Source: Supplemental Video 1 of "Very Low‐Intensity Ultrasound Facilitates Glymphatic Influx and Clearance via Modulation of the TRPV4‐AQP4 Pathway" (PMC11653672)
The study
The authors apply VLIUS (1 MHz, pulsed, no microbubbles, 5 min) to the heads of anaesthetised C57BL/6 mice and test whether it affects the movement of cerebrospinal fluid (CSF) into the brain and the clearance of substances from it.

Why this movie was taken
It is the live, through-the-skull view of CSF tracer after injection into the cisterna magna. The skin over the top of the skull was cut open and the skull imaged by fluorescence macroscopy. Left panel: control mouse; right panel: VLIUS mouse, stimulated right after the infusion (6 µl at 1 µl/min). The only marker is the fluorescent tracer (Alexa Fluor 555). Colours are false colours for pixel intensity (bar 0 to 4095, arbitrary units): black/blue low, then cyan, green, yellow, red, white highest. Exposure was the same for both groups. Images were recorded every 30 s over 0 to 64 min from the start of injection; the clock is printed in minutes. No scale bar is visible. Head orientation is not labelled. The mouse pointer is a recording artefact.

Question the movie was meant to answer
Where and when does CSF tracer signal appear over the brain in a control and a VLIUS-treated mouse, and do the two differ?

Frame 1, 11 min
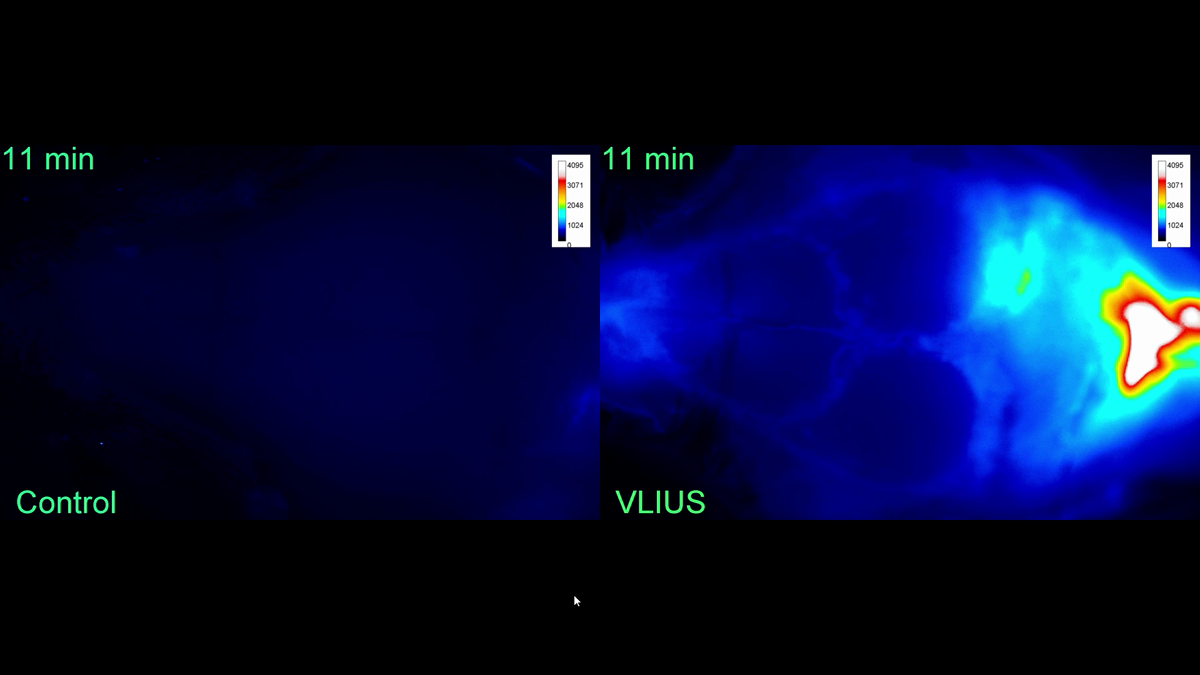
Cerebrospinal fluid fills the subarachnoid space around the brain, and the cisterna magna, beneath the back of the cerebellum, is where the tracer enters. From other work, arterial pulsation and fluid secretion help move CSF through the cisterns and along pial arteries; some enters tissue along perivascular spaces, bordered by astrocyte endfeet rich in aquaporin-4, and some leaves by meningeal, cranial nerve and nasal routes. The experiment asks whether ultrasound alters this transport.

Infusion ended at about 6 min, so the 5 min stimulation should have just finished. In the control, almost no tracer has reached the dorsal surface; only a weak glow lies at the presumed caudal edge. In the VLIUS mouse, tracer saturates the detector at the presumed injection end and extends forward over the probable cerebellar region, more strongly on one side. Faint signal follows the midline and lines around the dark cortical fields, either fluid spaces along vessels and sinuses or skull sutures, and a weaker patch lies near the presumed snout.

The mice already differ, but without a pre-stimulation frame, ultrasound cannot be separated from unequal delivery, leakage at the injection site or framing. Through-skull signal also cannot show that tracer has entered brain tissue.

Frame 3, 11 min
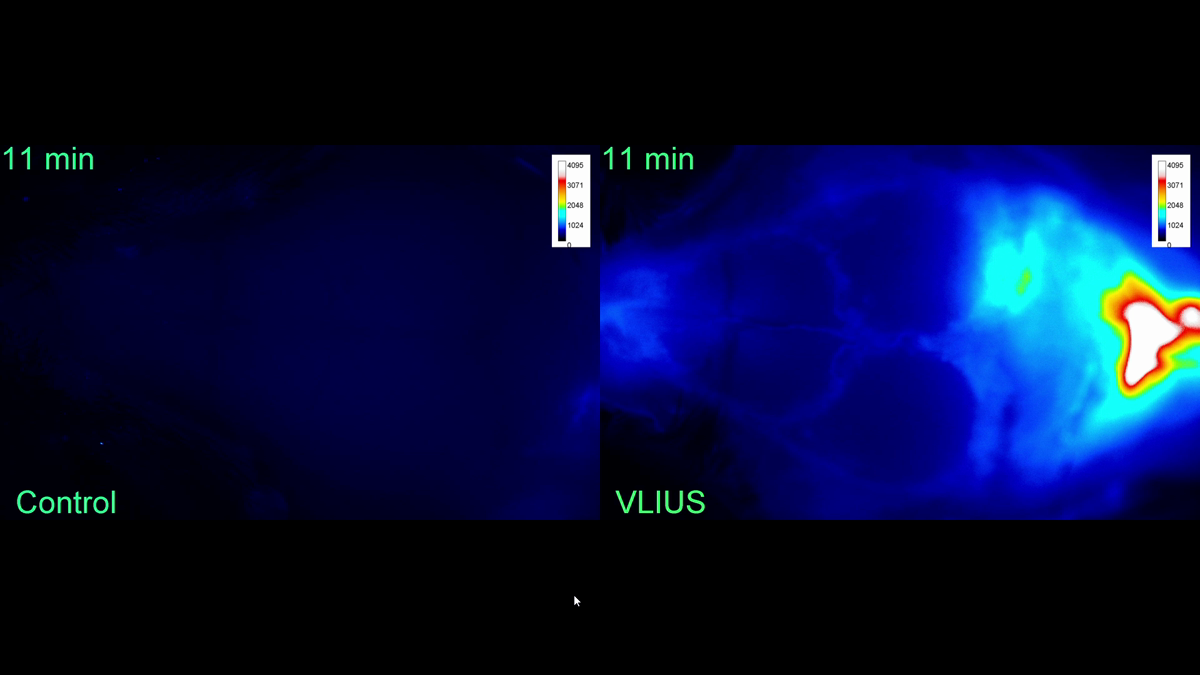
Neither mouse's CSF tracer visibly redistributes here. The printed clock still reads 11 min, and since images were taken only every 30 s, this is probably the same recorded time point shown again, so it cannot tell us that CSF flow has paused or that the tracer has reached a steady state. In the control, the dorsal surface remains almost free of tracer apart from the weak glow at the presumed caudal edge. In the VLIUS mouse, the saturated pool near the presumed injection end, the lopsided signal over the probable cerebellar region and the faint midline and snout signals all keep their extent and intensity.

The difference between the animals therefore stands as before, with its cause unresolved. Later time points will have to show whether tracer moves forward from the caudal pool along the fluid spaces, or whether that pool stays put, as a local leak might.

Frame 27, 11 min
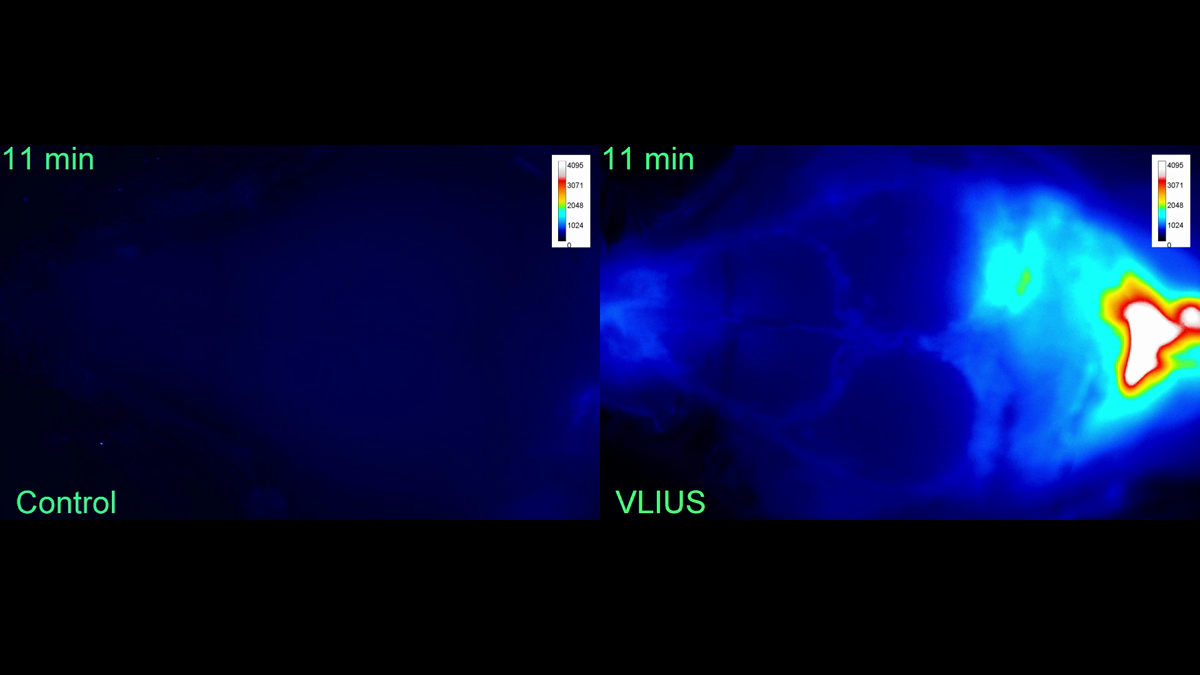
The CSF tracer has not visibly moved in either mouse. The control does turn very slightly brighter, but by the same small amount (under 1% of the scale) over snout, cortex, caudal edge and fur in a single step. Tracer carried by CSF would favour a source or a route, so this is more likely a new exposure with a small shift in background or light than tracer arriving. In the VLIUS mouse nothing changes and the clock still reads 11 min, so this is probably the same recorded image, and it says nothing about whether its CSF flow is fast, slow or stopped.

The control's dark dorsal surface need not mean that its CSF is failing to move. In other mouse studies, tracer from the cisterna magna reaches the perivascular space of the middle cerebral artery only after the first minutes (PMC12176260), and ventral signal exceeds dorsal signal at later times (PMC7706057). A phase beneath the brain would be largely missed by this view through the top of the skull. Poor delivery in the control remains equally possible.

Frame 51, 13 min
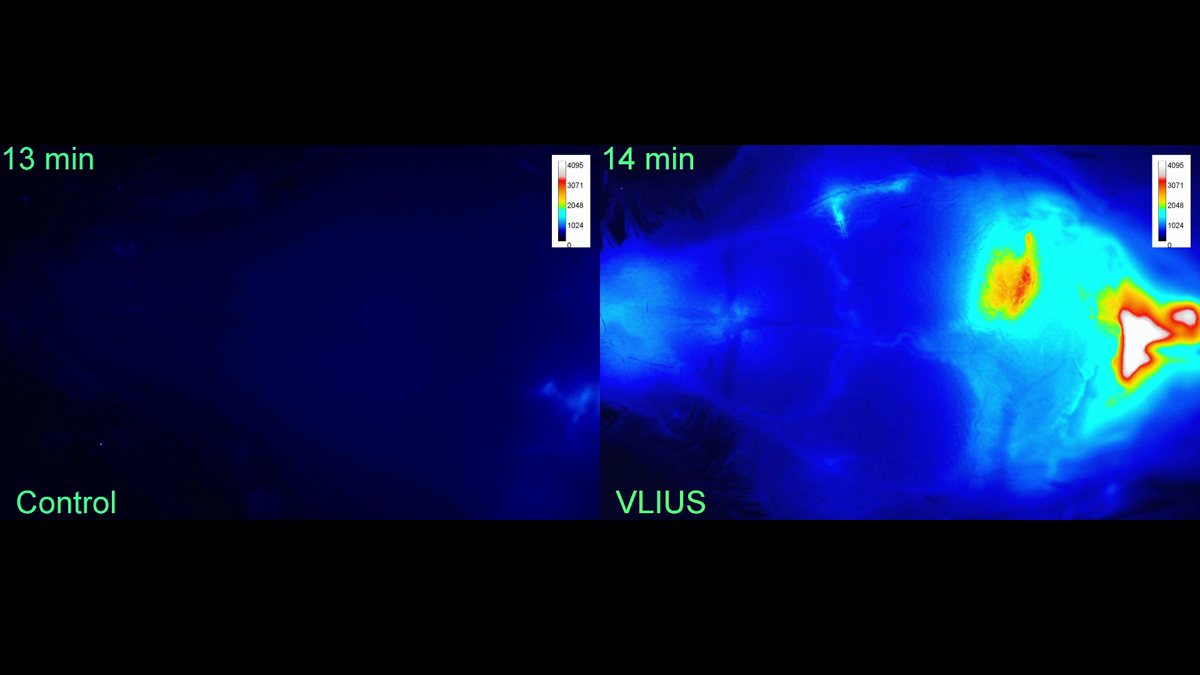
Tracer-laden CSF is moving forward in the VLIUS mouse: the saturated caudal pool loses about two fifths of its area as the one-sided patch over the probable cerebellum intensifies. Signal also builds in a branched line at the side of the skull, mostly on that same side, and at the midline near the presumed olfactory bulb–frontal border. The lateral branch could be CSF tracer climbing beside the middle cerebral artery from the basal cisterns, and the frontal focus tracer nearing nasal outflow routes; fluid leaking along sutures or cut tissue would look similar.

Part of the rise is not transport: between 11 and 12 min the whole VLIUS view brightens and sharpens abruptly, hair included, probably from refocusing. The lateral branch becomes visible in that very step, so its arrival cannot be dated; the local gains that follow, about half again at the branch by the end of this interval, are the better evidence. The sinuous midline and curved transverse lines now look more like sutures than fluid spaces.

The control gains only a small caudal patch, so some tracer is arriving there. Its clock reads 13 min against 14, too small an offset to explain the difference.

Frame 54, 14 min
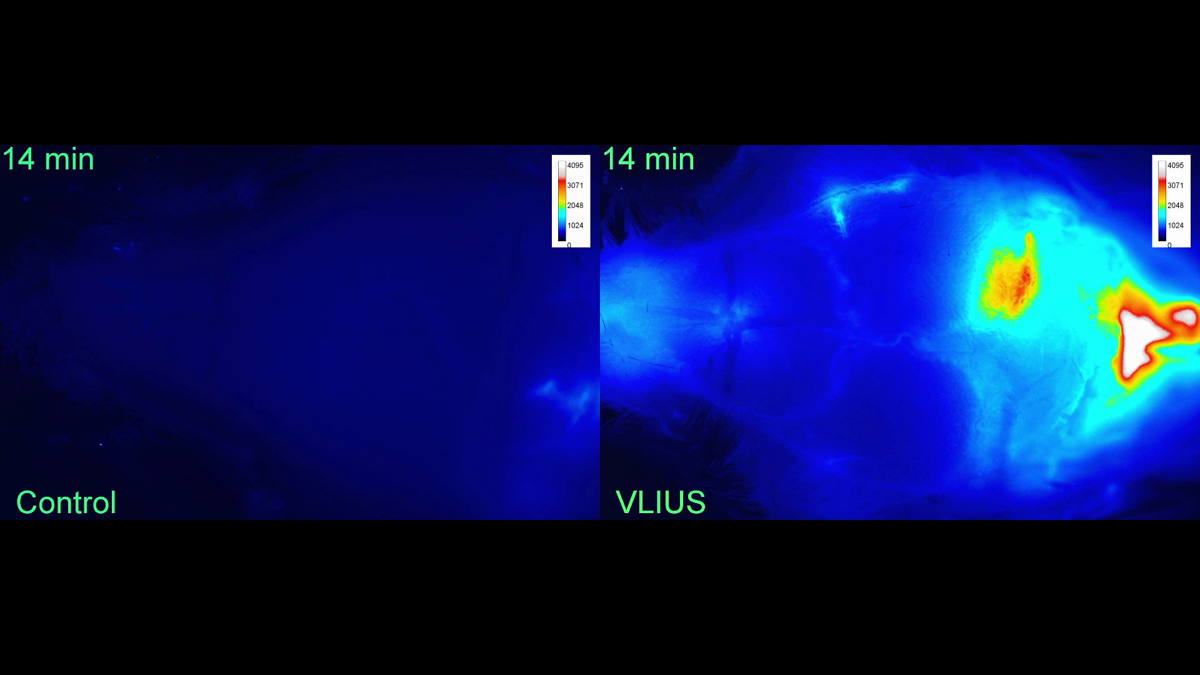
The control mouse's CSF tracer has not clearly advanced. Its whole head turns slightly brighter in a single step as its clock passes to 14 min, while the small caudal patch keeps its shape and its forward edge. Tracer carried by CSF should spread from a source or along vessels, so a rise this even and abrupt more likely comes from a change in focus or light, like the earlier step in the VLIUS mouse. A little light scattered up from tracer in the basal cisterns could contribute, but only a continued, patterned rise would support that.

The VLIUS mouse shows no change and its clock still reads 14 min, so this is probably the same recorded image, and it says nothing about whether its CSF flow has slowed.

Both clocks now agree, so at a matched time the VLIUS mouse has far more tracer signal over its dorsal surface. Unequal delivery or leakage remains as possible a cause as ultrasound.

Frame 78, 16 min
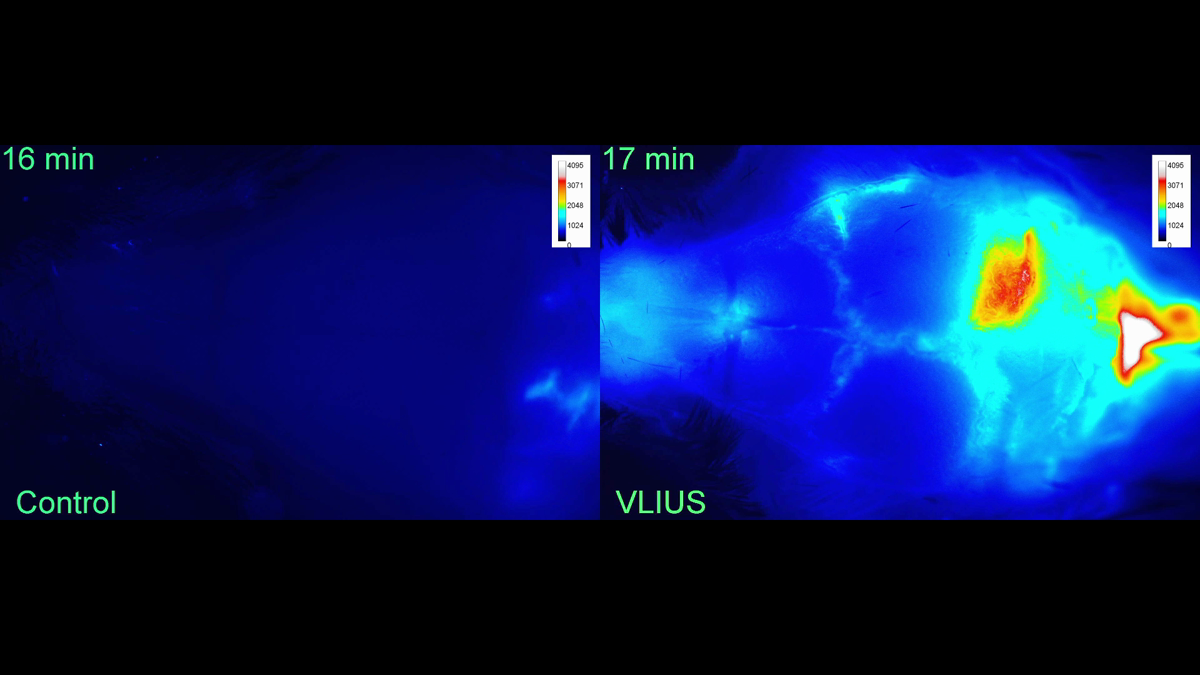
In the VLIUS mouse, CSF tracer keeps redistributing forward: the saturated caudal pool shrinks, its small satellite dropping below saturation, while the one-sided cerebellar patch strengthens and widens. The frontal midline focus and snout patch rise gradually too, consistent with tracer nearing nasal outflow, though not proof of exit.

Signal also joins the lateral branch to the midline, then appears on the opposite side, and the midline behind it brightens toward the cerebellum. This crossing, ragged path resembles the coronal and sagittal sutures more than two middle cerebral arteries, so my earlier arterial reading of the lateral branch is weakened. Tracer there may be in dural or perivenous spaces beneath the sutures, escaping through them, or leaking over the bone; thinner bone at sutures could also reveal deeper signal. The neighbouring cortical fields stay much dimmer.

The control's caudal patch brightens slowly and a faint second focus appears across the midline, so tracer is arriving there, but only caudally. Its clock trails by a minute, too little to explain the gap.

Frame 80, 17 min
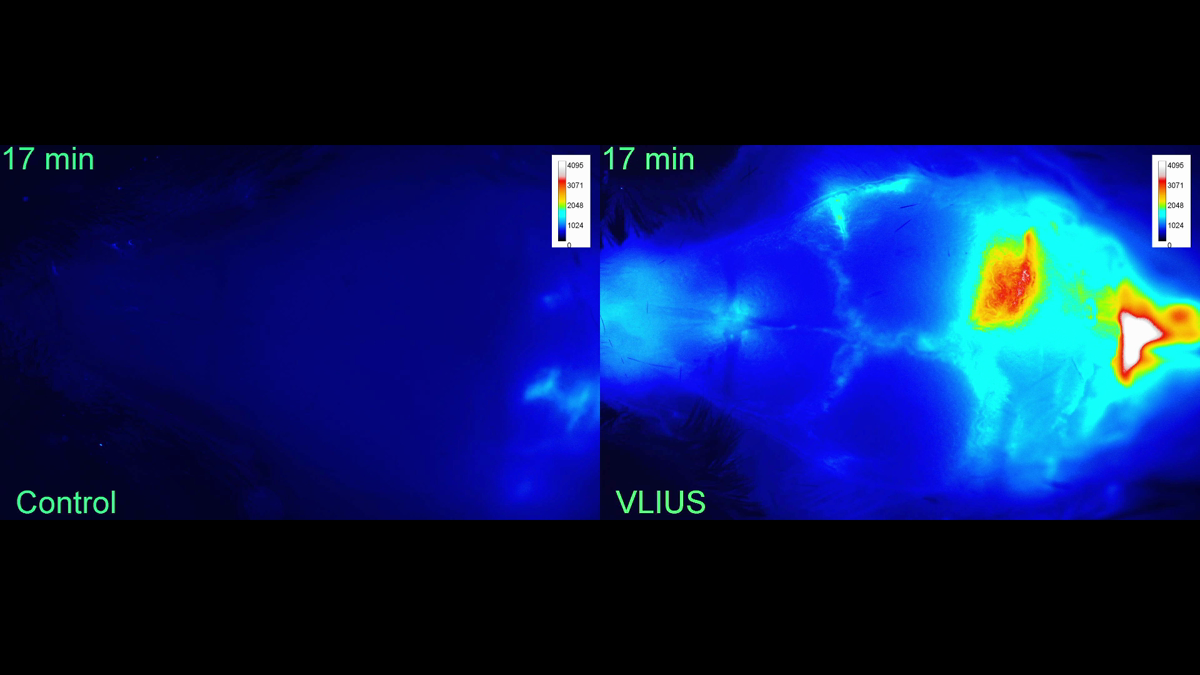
The control mouse's CSF tracer continues to accumulate caudally. The irregular patch brightens without changing outline, the weak foci on either side of it become clearer, and the surrounding haze strengthens and reaches slightly forward. The rest of the head barely changes, so this is local arrival, unlike the earlier whole-field step. The fixed outline suggests more tracer collecting in, or shining through, the same spaces, rather than a front sweeping over the brain. The haze is probably light scattered by bone and muscle from tracer deeper around the cerebellum and cisterna magna.

The head's long axis runs between the patch and one of the weak foci, at similar distances from each, so these two are probably a left–right pair, filling unequally; the third focus lies farther out on the patch's own side. Paired filling fits tracer in CSF spaces on both sides of the cerebellum better than a single midline source.

This continuing rise argues against complete failure of delivery, though a smaller dose remains possible. The VLIUS mouse is unchanged at 17 min, probably the same recorded image, and at this matched time its dorsal signal remains far stronger and more widespread.

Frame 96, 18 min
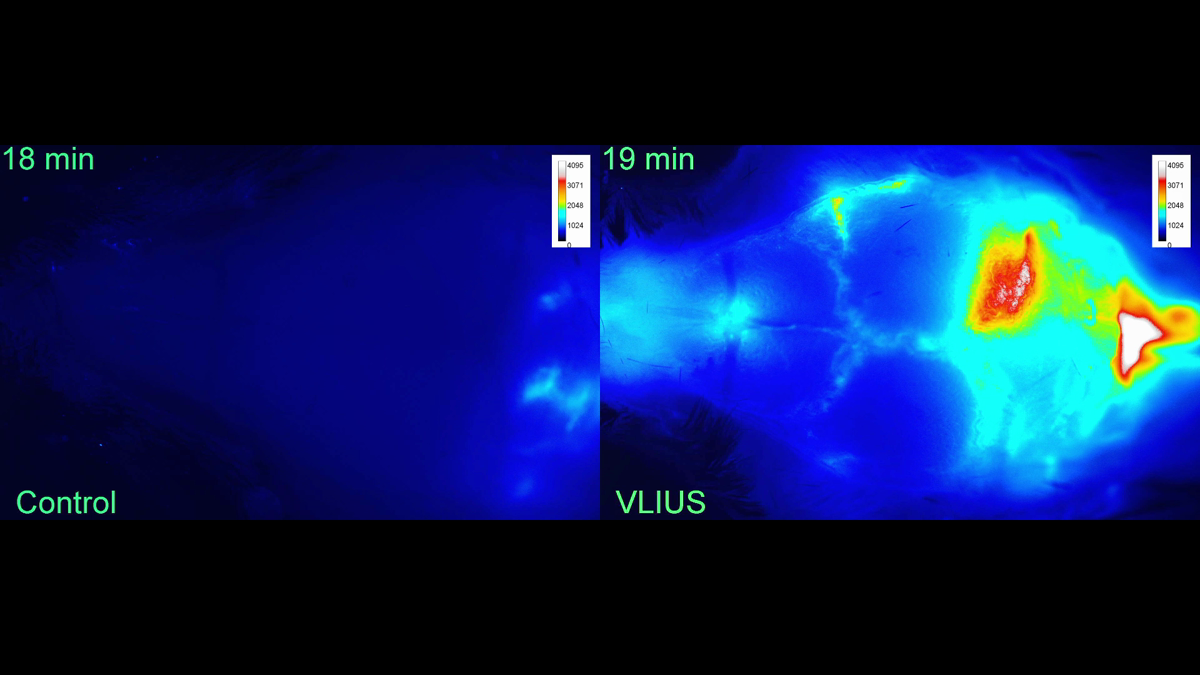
CSF tracer keeps building up in the VLIUS mouse along routes it already occupied, without a new front crossing the cortex. The core of the one-sided cerebellar patch now reaches detector saturation, so later gains there will be hidden, and signal strengthens between it and the caudal pool and on the opposite cerebellar side. The saturated pool barely changes, which could mean supply matches loss, or that saturation masks a fall.

The lateral branch brightens in small, crisp spots, and the frontal midline focus rises more clearly than the diffuse snout patch. Because bone blurs deep fluorescence, such sharp detail suggests that some tracer lies superficially, in or near sutures, dura or the bone surface. The frontal focus could also be fed from the olfactofrontal cistern, the CSF space between the olfactory bulbs and frontal cortex, where other through-skull work in mice found strong tracer signal (PMC7706057).

The control's main caudal patch and its other caudal foci brighten slightly within fixed outlines. Its clock trails by one minute, too little to explain the gap.

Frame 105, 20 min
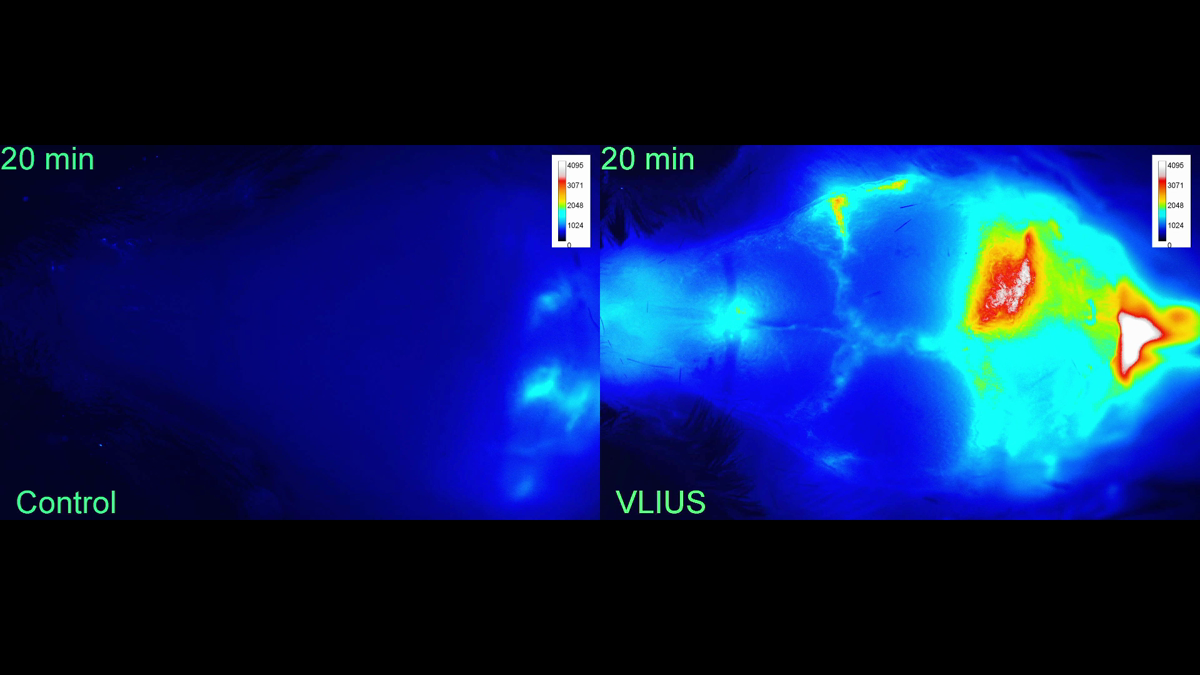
Tracer is still collecting in the control mouse's caudal CSF spaces some 14 min after infusion ended, so injection pressure alone is unlikely to be driving it. CSF motion and diffusion are probably redistributing tracer around the cisterna magna and cerebellum, although slow seepage into neck tissue is also possible. The main patch and the foci around it brighten gradually within the same outlines, and the haze around them strengthens, while the front of the head stays dark. Overlying bone and muscle may set those outlines by letting more light through in some places than in others.

In the VLIUS mouse, gains are small: the cerebellar patch brightens at its margins, small spots strengthen on the opposite cerebellar side, and the lateral branch rises slightly. The cortical fields remain dim between these routes. The recorded images span about one and a half minutes for the control and one for the VLIUS mouse, whose cerebellar patch is also partly saturated, so the changes cannot be compared directly as rates. At the matched 20 min, the control's dorsal signal still lags far behind.

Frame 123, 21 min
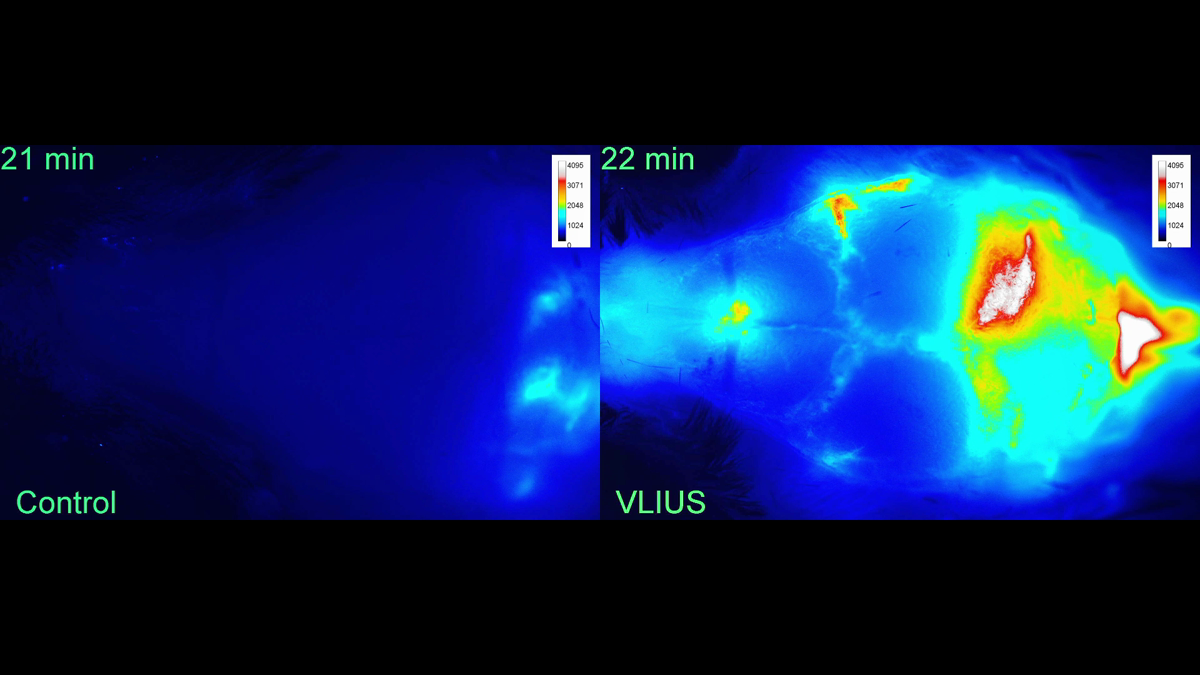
In the VLIUS mouse, CSF tracer is now building up on both sides of the probable cerebellar region. On the dimmer side, a strip strengthens just behind the cortical field, first near the midline, then as a separate spot farther out. It roughly mirrors the front of the saturating patch, so tracer may be filling a paired space, perhaps the cistern between cerebrum and cerebellum or dura along the transverse sinus. In other mouse work, tracer was retained in the transverse fissure beneath that sinus rather than in the dura (PMC7706057), which favours the cistern. This symmetry weakens a purely one-sided leak, though spread along bone remains possible. The patch's saturated core also enlarges.

The frontal midline focus rises clearly while the midline just behind it stays dim. Its tracer therefore probably arrives mainly by a deeper route, such as the basal cisterns and olfactory region, rather than along the visible dorsal line. The cortical field beside the patch brightens faintly, which scattered light could explain without tissue entry.

The control's caudal accumulation continues slowly. The smaller focus across the midline brightens by about a seventh and the main patch by less than a tenth, so the two sides are becoming more alike, while the front stays dark.

